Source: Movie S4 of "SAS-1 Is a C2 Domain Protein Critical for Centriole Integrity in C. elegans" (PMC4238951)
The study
The authors study sas-1, a locus found in a screen for parental-effect embryonic lethal mutations in the nematode C. elegans. They film early embryos and label centrioles, the small microtubule-based organelles that help form centrosomes, to ask what the gene does, and whether its function is needed from the father, the mother or both.

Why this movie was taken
It is one of several recordings of the first cell divisions, to be compared with a wild type embryo (Movie S1) and other sas-1 mutant embryos. It shows one embryo from sas-1(t1476) homozygous mutant animals; this allele is temperature-sensitive, and the related table reports embryos at 24°C. Imaging is transmitted-light time-lapse DIC, in a single grey panel, with no fluorescent marker. The recording runs from pronuclear migration until the end of the second cell cycle. Frames are 5 s apart; the printed clock (h:min:s, followed by a frame number) runs from 0:00:00 to about 0:56:10. The embryo is about 50 µm long; there is no scale bar.

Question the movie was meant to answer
How do spindle assembly and cell division proceed in the first and second cell cycles of a sas-1 mutant embryo?

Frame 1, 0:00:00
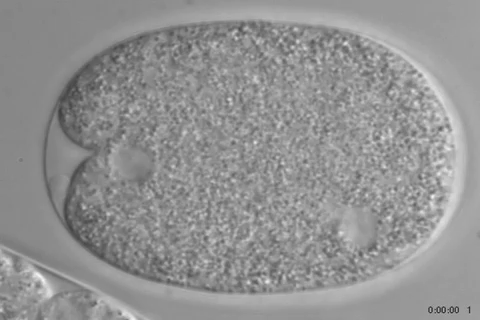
This is a one-cell C. elegans embryo soon after fertilization, with the oocyte and sperm pronuclei still apart. Each pronucleus excludes yolk granules, so it shows as a smooth disc in the granular cytoplasm. The one at the indented pole is probably the oocyte's, since a small body resembling a polar body sits in the gap under the eggshell there, which would make that end anterior. The other, near the opposite end and off the long axis, is then the sperm pronucleus. The deep infolding beside the oocyte pronucleus, against the smooth opposite end, fits the anterior actomyosin contractility known from polarizing wild-type zygotes.

Normally the oocyte contributes no centrioles. The sperm brings two, which recruit maternal pericentriolar material and form two centrosomes. Their microtubules draw the pronuclei together and build a bipolar spindle. Each centriole also seeds a daughter, so each two-cell blastomere inherits a pair and can again make two poles. Counting poles in the two cycles therefore tests whether inherited centrioles work and persist, and whether new ones form, in this sas-1 mutant.

DIC cannot resolve centrioles, and I cannot identify asters with confidence yet. No spindle exists, so nothing here shows a centrosome defect.

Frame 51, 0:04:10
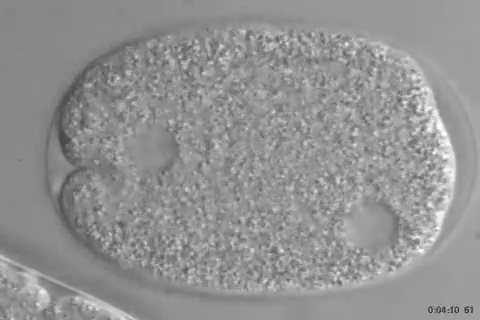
Both pronuclei are growing while they remain far apart, and the cortex is actively contracting. Each clear disc widens steadily by about a quarter to a third, as expected when a pronucleus imports proteins, decondenses its chromatin and probably replicates its DNA. The oocyte pronucleus has moved only a few micrometres away from the infolding, and the sperm pronucleus stays near its end of the embryo, so the fast, microtubule-driven meeting has not started.

The cell surface at the sperm end pulls back from the eggshell, partly relaxes, then retracts again into an uneven contour, probably through actomyosin contraction. The infolding opposite narrows. This weakens my earlier reading of established anterior contractility: in wild type, the sperm centrosome normally quiets the cortex nearby. Polarization may simply not have begun, or the centrosomal cue may be weak or late; cortical shape alone cannot distinguish these.

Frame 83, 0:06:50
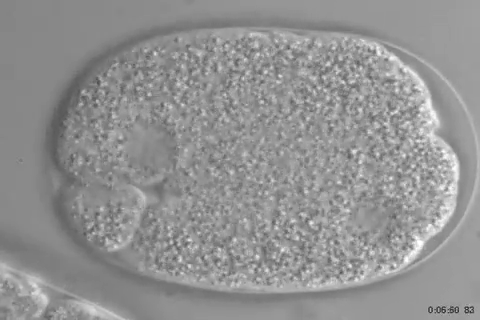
The actomyosin cortex is now contracting strongly at both ends, while the pronuclei remain apart. At the presumed sperm end, the surface first relaxes almost smooth by about 5:00, then retracts from the eggshell and folds into a notch that persists and deepens from about 6:00. Beside the other pronucleus, the infolding turns sideways and outlines a rounded lobe of yolky cytoplasm with no visible nucleus. The lobe may still be connected out of this plane, so this is not evidence of cytokinesis.

Ruffling is normally strongest at the anterior, so the ruffles weaken my anterior-posterior and oocyte/sperm assignments: either they are reversed or the cortex is not yet polarized. A weak centrosomal cue is possible but untested here.

The pronucleus at the ruffling end shrinks in section and fades behind granules, probably by leaving the focal plane rather than by envelope breakdown. No directed pronuclear migration or spindle is visible yet.

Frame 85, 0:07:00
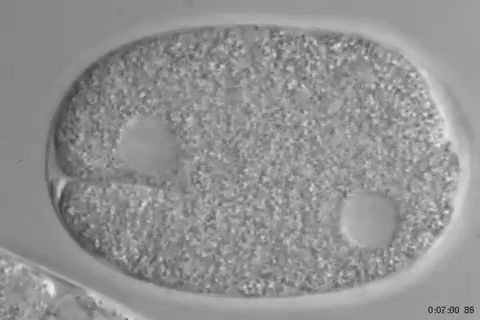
The zygote is still in interphase, with both pronuclei intact and about 27 µm apart, so the fast migration that brings them together has not begun. The pronucleus at the ruffling end returns within 5 s as a sharp, round disc about 7 µm across, nearly matching its partner. No nucleus regrows that fast. The focal plane has shifted, which confirms that its fading was optical and not envelope breakdown.

The new plane also shows the yolky lobe opening into the main cytoplasm past the inner end of the infolding. The lobe is therefore part of the zygote, and the infolding is a deep, incomplete cortical ingression, probably actomyosin-driven, rather than a division.

At the other end, the cortex now lies closer to the eggshell with only a shallow notch. Because the plane changed, this cannot be read as relaxation, and the earlier retraction may be local to one depth. Polarity and centrosome function remain untested.

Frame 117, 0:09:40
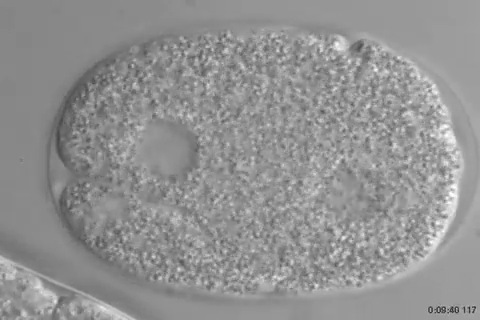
The two pronuclei are now moving toward each other: their centres close from about 27 to 24 µm by 9:10, a little over 1 µm per minute. This is far slower than the fast, microtubule-driven migration seen late in wild type. The pronucleus at the ruffling end drifts steadily inward by about 3 µm; its partner starts later, mostly after 9:00, and moves about 2 µm. Early astral microtubules or cytoplasmic flow could drive this, but without a clear aster I cannot say whether the centrosomes are working.

The actomyosin cortex stays contractile at the ruffling end and along the adjoining flank, where a new notch forms by about 8:40 and persists. The infolding at the other end becomes a short, open cleft, consistent with regression, although focus also shifts. In wild type, ruffling would mark the anterior. Here it is a weak guide, because zygotes lacking normal centrosomes often polarize from both poles (PMC6417861). A body resembling a polar body still lies by the cleft, so I keep the cleft end as anterior, provisionally.

After about 9:00 granules cloud the pronucleus at the ruffling end while the other stays distinct, more likely from depth than envelope breakdown.

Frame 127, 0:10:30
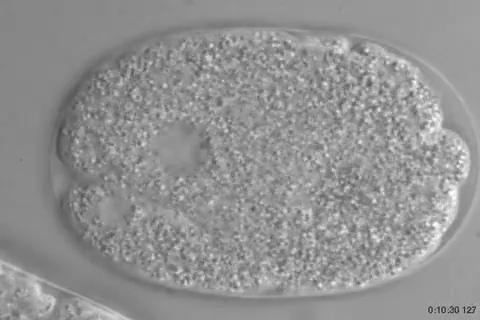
The actomyosin cortex at the ruffling end is deforming quickly while the pronucleus near the cleft moves inward. From about 9:50 a yolk-filled lobe bulges toward the eggshell as the surface beside it draws back. A sharp notch forms between them by 10:00, deepens by 10:20 and then holds. Local contraction probably raises cortical tension there and pushes cytoplasm into a weaker neighbouring patch. The lobe remains broadly open to the zygote, so this is not cytokinesis. Such vigorous contraction is anterior behaviour in wild type, but it does not settle the axis here.

The pronucleus near the cleft, presumed to be the oocyte's, advances roughly 1.5–2 µm in 50 s, faster than before. Its rim looks rougher, but the focal plane shifts slightly, so envelope breakdown cannot be inferred. The presumed sperm pronucleus is lost among granules, so their separation can no longer be measured.

Beside the cleft, a yolk-poor body about 4 µm across comes clear at 10:00–10:30. A fainter patch lay in the same place at about 1:40, so it is probably a lasting structure that drifts in and out of focus, perhaps a small extra nucleus. With no clear aster or spindle, centrosome function remains untested.

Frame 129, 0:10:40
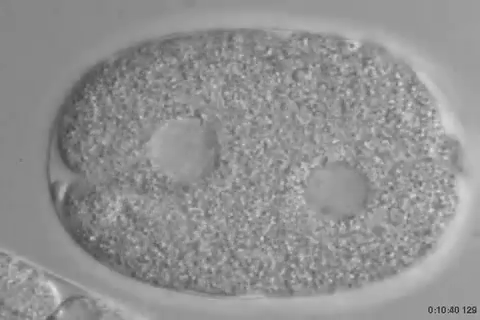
The zygote still has two intact pronuclei, and they are converging faster. Focus has shifted by the next 5 s frame, bringing the presumed sperm pronucleus at the ruffling end back as a sharp disc about 7–8 µm across, nearly matching its partner. Its disappearance was therefore optical, and the rougher rim of the other pronucleus was not envelope breakdown. Their centres are now about 19 µm apart, against 24 µm a minute and a half ago. The approach has risen from a little over 1 to about 3 µm per minute. This would fit sperm asters beginning to capture and pull the oocyte pronucleus by dynein, as known in wild type, but cytoplasmic flow could contribute and no aster is clear.

The cleft beside the presumed oocyte pronucleus persists at this depth. The ruffling end looks flatter, which may reflect only the new plane, not relaxation. A small refractile body in the cleft could be a polar body, which favours this end as anterior, although the axis remains provisional.

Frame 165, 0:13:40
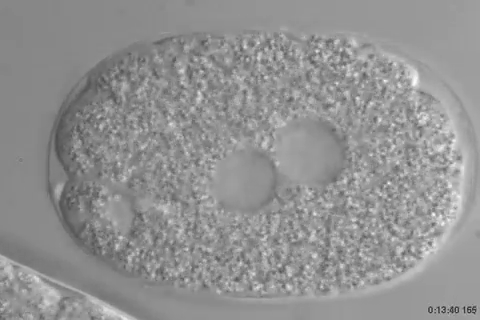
The pronuclei have completed their migration and now lie against each other. Their approach accelerates: centres close from about 19 to 14 µm by 12:10, then to about 8 µm by 12:40, over 10 µm per minute at the end even though focus shifts. Such a final dash fits known wild-type capture of the oocyte pronucleus by sperm asters and dynein pulling, so at least one working microtubule-organizing centre is likely. It does not show whether there are two, and no aster is clear.

The pronucleus from the cleft end makes most of the last dash, about 4 µm in 20 s while its partner moves about 1 µm. In wild type the oocyte's does this, and the neighbouring possible polar body agrees, which supports the cleft end as anterior. They meet about 53% of the way along the egg from the cleft end, against about 63% from the anterior in the wild-type recording, and a notch persists in the opposite cortex, so polarity may still be abnormal.

The small clear body beside the cleft returns to focus from 12:40, about 3–4 µm across. It may be an extra nucleus or retained polar-body material. The pronuclei stay intact and the pair barely moves for the last minute.

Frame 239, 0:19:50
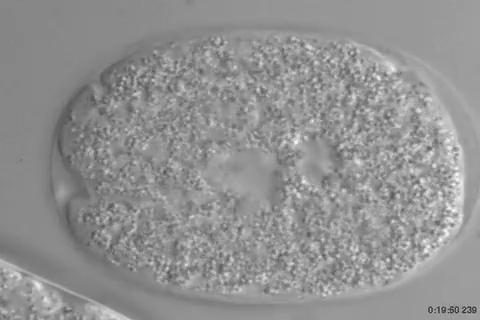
The zygote has entered mitosis, apparently without first placing two centrosomes on either side of its joined pronuclei. For about three minutes the touching pronuclei keep their smooth outlines. By 17:40 the one nearer the cleft has an uneven rim, and by 18:50 it is a ragged clear patch. Its partner turns angular by about 19:00, then shrinks by 19:50 to about 5 µm across, from 8 µm, as granules invade. Envelope breakdown thus looks asynchronous, the cleft-side pronucleus leading by roughly a minute.

In wild type, a centrosome pair flanks, centres and rotates the joined pronuclei before breakdown, and the spindle forms afterwards. Here the pair keeps its oblique position, granules separate the pronuclei by 18:50, and no paired asters flank them. The sperm centrosomes may be missing, weak or out of this plane.

The extra body near the cleft darkens, shrinks and fades between 19:20 and 19:50 while the plane holds fairly steady, which supports an extra nucleus entering mitosis with the others. The notch at the opposite end flattens while a new ingression forms near the cleft end, agreeing with that end as anterior.

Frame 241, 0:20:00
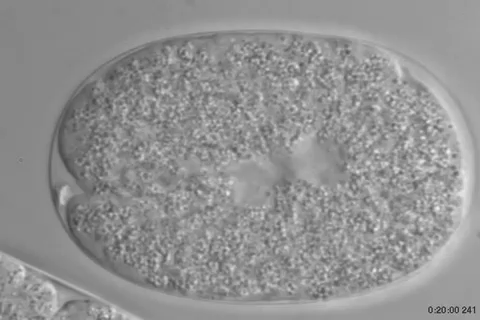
The zygote is in mitosis, and a focus shift now shows its two sets of pronuclear contents still joined. At this depth two yolk-poor regions, roughly 6 µm across with centres about 8 µm apart, lie near mid-embryo along the long axis, linked by a narrow, granule-free bridge. They sit where the two pronuclei were, so they are probably the pronuclear remnants, each with its own chromosomes. The bridge could then be a microtubule focus between them. Two asters at the ends of a small spindle are the alternative, but neither region carries a clear set of radiating granule rows. DIC at one plane cannot decide; rows converging on the bridge, or poles moving apart, would.

The region farther from the cleft looks larger and the nearer one smaller than 10 s ago, too fast for growth, so the earlier shrinkage of the partner pronucleus was probably partly optical.

The cleft persists with a refractile body in it, probably a polar body, which supports this end as anterior. The neighbouring ingression is absent here, but may lie at another depth.

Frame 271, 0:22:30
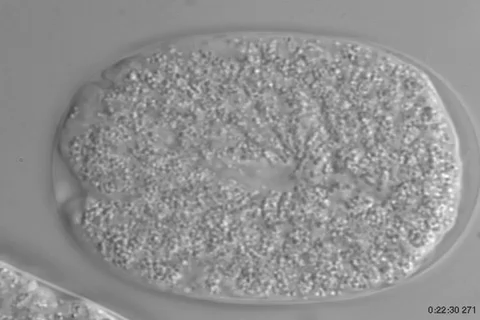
The zygote now organizes its cytoplasm around a single microtubule focus, suggesting a monopolar rather than bipolar first spindle. Within about 20 s, by 20:10–20:20, yolk granules begin to line up in rows that converge on the bridge between the two yolk-poor regions. By 21:40–22:00 the rows radiate strongly from that one place. Growing astral microtubules probably create these rows by excluding or aligning granules. The two clear regions do not separate as spindle poles would; they draw in and flatten along the long axis. They are therefore most likely remnants of the two pronuclei flanking one aster. In the wild-type recording the pronuclei instead merge between two asters that move apart.

By 22:30 the rows still converge on one focus, beside a tapering clear patch roughly 10 µm long. One working centrosome could fit sperm centrioles that were missing or lost, but a second pole above or below this plane, or two unseparated poles, remains possible.

The cortex looks retracted at the end opposite the cleft and folded beside the cleft, possibly renewed contractility, although focus has also shifted. No cleavage furrow is clear.

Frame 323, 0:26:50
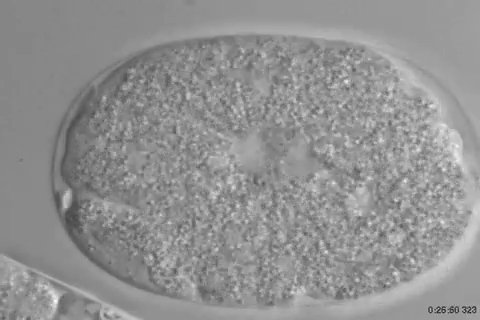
The zygote appears to be leaving mitosis without dividing, still organized by one microtubule focus. Yolk granules radiate from the mid-embryo clearing throughout, from 22:40 to 26:50. A yolk-poor streak runs from it to a second clearing near the presumed posterior, but no comparable set of rows surrounds that clearing. It is therefore more likely a displaced chromosome mass than a second pole. The centres are about 12–14 µm apart by 23:50 and about 15–16 µm from 24:40. The aster accounts for most of this, shifting about 5 µm toward the anterior while the second clearing stays near its place. Cortical dynein probably pulls the lone aster; this resembles anaphase elongation without being a bipolar anaphase.

The posterior cortex draws back and bulges into yolk-filled lobes from 25:20, fitting contractility as Cdk1 activity falls. The flanks only dimple, and no furrow crosses the zygote.

By 26:50 two clear patches lie side by side at mid-embryo, with a smaller one toward the posterior: probably nuclei reforming in shared cytoplasm, although a focus shift may have revealed the second patch.

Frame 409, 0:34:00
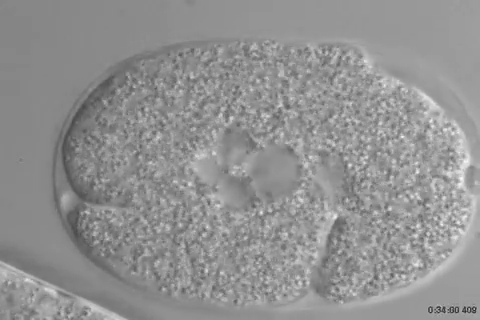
The zygote has left mitosis as one cell with several nuclei, and cytokinesis is incomplete. The clear patches swell into smooth discs, confirming envelope reassembly and nuclear import. The posterior patch grows from a faint spot to about 6 µm, with no visible aster, so it is a reforming nucleus. Granule rows instead radiate from the mid-embryo cluster until about 30:50 and are gone by 31:30, as expected when the aster shrinks in interphase. Five nuclei are visible by about 30:20, probably because chromosomes scattered around one microtubule focus and were enclosed in separate groups.

Two notches form on one flank by 28:00. The anterior one regresses, while the other deepens to roughly 10 µm by 31:40, then stalls with no partner opposite. It starts between the cluster and the posterior nucleus. In other work, asters inhibit contractility nearby, so a furrow can form where asters are absent, separately from the one at the spindle midzone (PMC9799973). Without a robust midzone, this one probably cannot finish. The posterior nucleus then moves toward the cluster; its fading at 34:00 could be focus.

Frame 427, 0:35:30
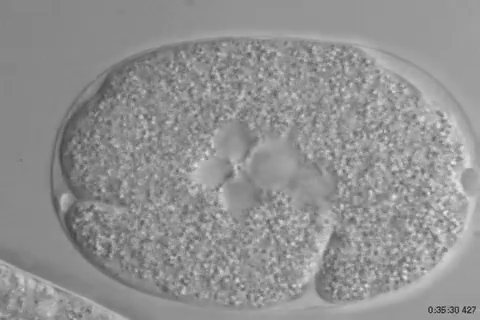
The five nuclei are gathering into one cluster in the undivided cytoplasm, which is still in interphase. The posterior nucleus is sharp again at 34:20, so its fading was optical. It then closes the granule-filled gap and by about 34:40 abuts the largest nucleus. The other three and the largest ring a small granular spot, probably a shared microtubule focus to which dynein on their envelopes draws them, although no aster is visible.

By 35:20–35:30 the posterior nucleus loses its rim and looks smaller, while its four neighbours stay smooth and intact. It has already faded and returned once, so it is probably slipping out of the focal plane. Envelope breakdown of one nucleus alone is less likely in shared cytoplasm.

The one-sided furrow never advances and its tip may slip back slightly, as expected without midzone support. The cortex also draws away from the eggshell on the anterior flank, suggesting renewed contractility. A rounded body outside the presumed posterior pole could be a polar body or a cortical bleb, so the axis remains provisional.

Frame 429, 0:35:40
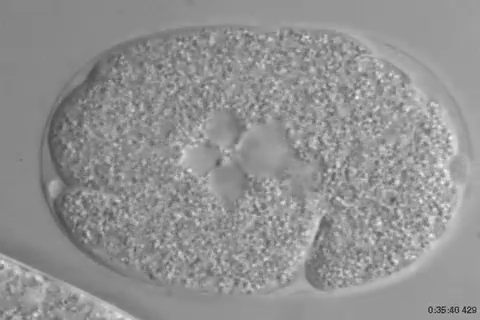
The zygote changes little biologically in these 10 s: it remains one undivided interphase cell with five clustered nuclei. The whole embryo, eggshell included, is displaced within 5 s and the focal plane shifts slightly, so abrupt differences need caution.

The posterior nucleus looks less distinct, with granules now over its clear area beside the largest nucleus. A nucleus slipping below the focal plane would look like this, and nothing else suggests mitotic entry. The largest keeps a continuous outline and the three smaller ones stay round and smooth, so their envelopes are intact. All four still ring the small granular spot, fitting a shared microtubule focus, although no aster is visible.

The one-sided furrow holds its depth relative to the cell. A faint, thin line now runs from near its tip toward the presumed posterior pole. It could be a fold of furrow membrane at this depth, but it appeared with the refocus, so it does not show that cytokinesis has resumed.

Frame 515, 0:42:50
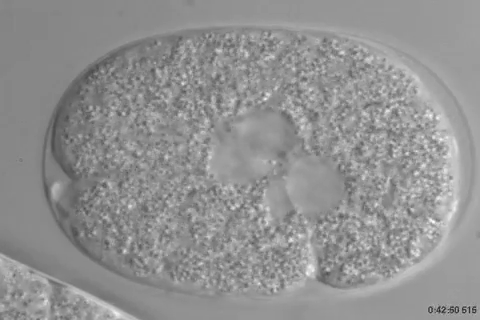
The zygote is still in interphase and undivided, with its nuclei growing and packing more tightly together. The nucleus on the posterior side of the cluster, lost at one depth around 38:00, is a smooth-rimmed disc about 7 µm across by 40:20 and stays intact, so its earlier fading was optical. Continued import and DNA replication probably drive the growth. A smaller nucleus flattens against it, and the nuclei still meet at a small granular spot, consistent with one shared microtubule focus that holds them together, though no aster is visible.

By 42:50 the boundary between the larger anterior nuclei blurs into one irregular clear area. Breakdown could be starting there, but overlapping nuclei or defocus would look the same.

The one-sided furrow shortens from about 9 to 6 µm, probably regressing without midzone support. The posterior cortex smooths, as expected when interphase contractility subsides. The rounded body at that pole flattens into an irregular bump by 39:00 and is lost by 40:20. That suits a cortical bleb better than a polar body, although focus changed at 37:40. No second spindle has formed.

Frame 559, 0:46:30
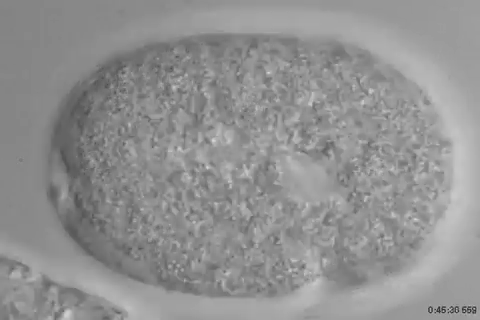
The undivided zygote has entered its second mitosis: its clustered nuclei lose their separate envelopes and their contents come to share one clearing. This supports the breakdown suspected at 42:50. The anterior nuclei are already irregular at 43:20, while the posterior one keeps a smooth rim. By 44:00 that nucleus is angular and its border with its small neighbour has vanished, and by 44:40 one oblique, yolk-poor band about 19 µm long replaces the cluster. The nuclei enter mitosis within about a minute of each other, as expected when shared Cdk1 activity drives them, and the cycle continues although cytokinesis failed.

The band becomes ragged but does not clearly lengthen by 46:00. Granules form faint rows beside it around 44:40, possibly along microtubules, but no paired asters or metaphase plate appear. A bipolar spindle is therefore unsupported, though a hidden pole is possible.

The old one-sided furrow persists without advancing. At 46:30 strong defocus probably explains the smaller clearing, so it does not show nuclear reformation or mitotic exit.

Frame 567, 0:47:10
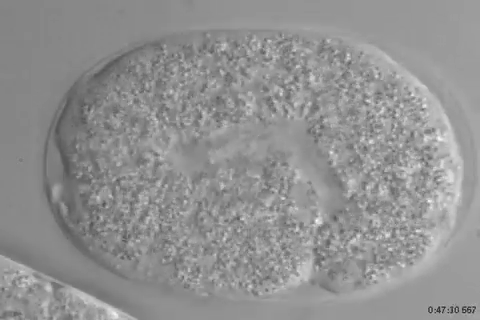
The undivided zygote is still in its second mitosis, and its spindle probably has three poles rather than one. Return of focus confirms that the small clearing at 46:30 was optical. The shared yolk-poor territory is now seen as an arch, with anterior and posterior arms of about 15 and 10 µm. Faint fibrous streaks run along the anterior arm toward a rounded, granule-free end. From about 46:40 granule rows fan outward from the bend and from the anterior end, and more weakly from the posterior end. Microtubule foci at these three places would make such a shape, each arm being a spindle that shares the pole at the bend. This contrasts with the single radial array of the first mitosis and weakens my earlier view that a bipolar or more complex array was unsupported. The posterior focus is the least certain, and no metaphase plate is resolved.

The old furrow can be followed as a thin line toward the posterior arm, and by 47:10 the posterior cortex looks more ruffled. Contractility may be rising as mitotic exit approaches, though small focus shifts contribute. The arms do not clearly separate, so anaphase is unproven.

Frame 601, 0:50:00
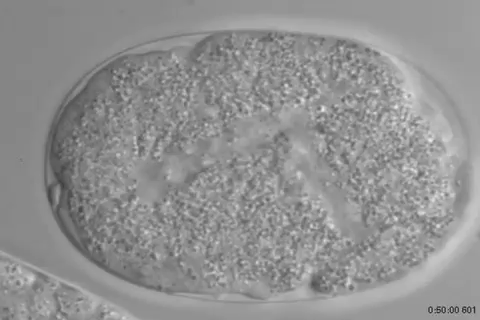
The undivided zygote is probably passing through anaphase on a spindle with three microtubule foci, so the arms I could not see separating at 47:10 now do. The outer ends of the arch move apart from about 18 to 22 µm by 48:00, then more slowly to about 25 µm by 50:00, while both arms lengthen and thin. Granule rows converge on the bend and on the anterior end, clearly by 48:40, and less strongly on the posterior end by 48:50–50:10. Each arm therefore resembles a spindle that shares the bend as one pole. Cortical dynein may pull the asters outward, as in wild type. Two more foci than in the first mitosis suggest that centrosomes separated or new ones formed. Fragmentation is also possible, since unstable centrioles can fracture into extra poles in embryos lacking SSNA-1, a partner of SAS-1 (PMC12141670).

From about 49:00 the cortex folds inward beside the anterior arm, on the flank opposite the old furrow, and the posterior cortex pulls further from the eggshell. This fits rising contractility at mitotic exit. The old furrow is now only a shallow indentation at this depth, and no furrow crosses the cell. Granules invade the arms by 50:00, probably as the spindle disassembles.

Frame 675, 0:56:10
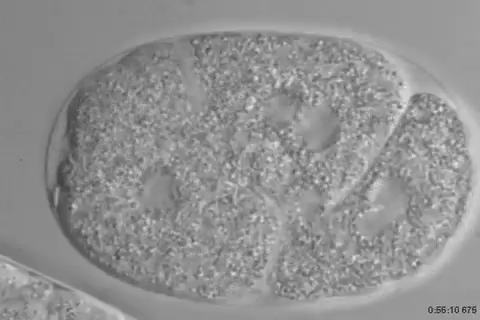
The embryo has left its second mitosis and is cleaving around what look like three nuclear territories, as expected from a spindle with three foci. Its yolk-poor arms break up by 53:00. Smooth nuclei re-form and grow at the old anterior end, at the bend (a touching pair) and toward the posterior, with a small extra clearing near the furrow tips. The pair fits the shared pole: each arm would send one chromosome set outward and one to the bend.

Furrows enter between these groups. From 51:00 the posterior cortex folds in and yolky cytoplasm fills a lobe beside it; this new furrow reaches about 16 µm by 56:10. The stalled furrow opposite deepens again from 52:00 to about 12 µm. A shorter fold enters between the anterior nucleus and the pair but does not cross the cell. Neighbouring asters or midzones probably position actomyosin here, giving the support missing in the first cycle.

From about 55:20 a thin pale line links the two long furrows, so they may be meeting just outside this depth. At 56:10 a gap of about 6–7 µm shows again, and abscission is unproven. Centrioles are unresolved: the extra foci could reflect separation, new assembly or fragmentation.

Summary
In *C. elegans*, sperm centrioles normally build the two centrosomes that join the pronuclei, form a bipolar spindle and position cytokinesis. In this zygote the pronuclei grow while the cortex contracts, then rush together and touch near mid-embryo by 12:40, the presumed oocyte pronucleus making the final dash. At least one microtubule-organizing centre therefore probably works. No centrosome pair flanks or rotates them, unlike in the wild-type recording. Their envelopes break down asynchronously around 18:50–19:50, and from 20:10–20:20 yolk granules radiate from one focus between the two remnants.

That single focus persists through mitotic exit, and the zygote remains undivided, re-forming five nuclei by about 30:20. A one-sided furrow deepens until 31:40, stalls and partly regresses. The nuclei cluster and enter mitosis again at 43:20–44:40, so the cell cycle continues without cytokinesis. From 46:40–47:10 an arched spindle shows three foci, at the bend and both ends; its ends move from about 18 to 25 µm apart by 50:00. Furrows then partition the cytoplasm around three nuclear territories by 56:10, with completion unproven.

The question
The movie answers this largely at the level of spindle shape. In the first cycle, one radial array (20:10–30:50), five nuclei and a stalled furrow best fit a monopolar spindle and failed division, although a second pole outside the plane is possible. In the second cycle, the shared cytoplasm probably forms a tripolar spindle (47:10–50:00) and begins abnormal cleavage (51:00–56:10). Other recordings of this genotype become bipolar (Movie S2) or stay monopolar (Movie S3) in the second cycle, so the outcome varies.

DIC cannot show whether centrioles were missing, lost, duplicated or fragmented, and homozygous mutants cannot separate paternal from maternal requirements. In other work, centrioles from sas-1(t1476) sperm lose integrity soon after fertilization (PMC12599939), which would fit the monopolar first mitosis. Sas-1 embryos also form both monopolar and multipolar spindles (PMC12141670).

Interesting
1. A small clear body sits beside the cleft by 10:00, probably earlier, and fades as the pronuclei break down. It may be an extra nucleus from failed polar-body extrusion, adding to the later nuclear count. Confidence is moderate to low. Histone and membrane reporters filmed from meiosis would test this.

2. The cleft-side pronucleus appears to lose its envelope about a minute before its partner. Unequal access to centrosomal Aurora A could cause this, since centrosomes and Aurora A are implicated in breakdown, which starts near centrosomes (PMC10355831). Confidence is moderate to low. Three-dimensional imaging of lamin or nucleoporin with a centrosome marker, compared with wild type, would test it.

3. The stalled first-cycle furrow persists through interphase and deepens again from 52:00. It may retain cortical actomyosin or anillin, or new spindle signals may happen to coincide with it. Confidence in the re-deepening is moderate, in the memory low. Myosin, anillin and microtubule reporters, plus laser ablation of nearby asters, could distinguish these.

4. About 25 min separate the two envelope breakdowns, against about 15 min in the wild-type recording (to AB) and in Movie S2. Temperature or embryo health could explain this, because the first cycle is slow too. A longer interval could give centrioles more time to separate or fragment. Confidence in the difference is high, in its cause low. Filming both genotypes at one controlled temperature would test it.

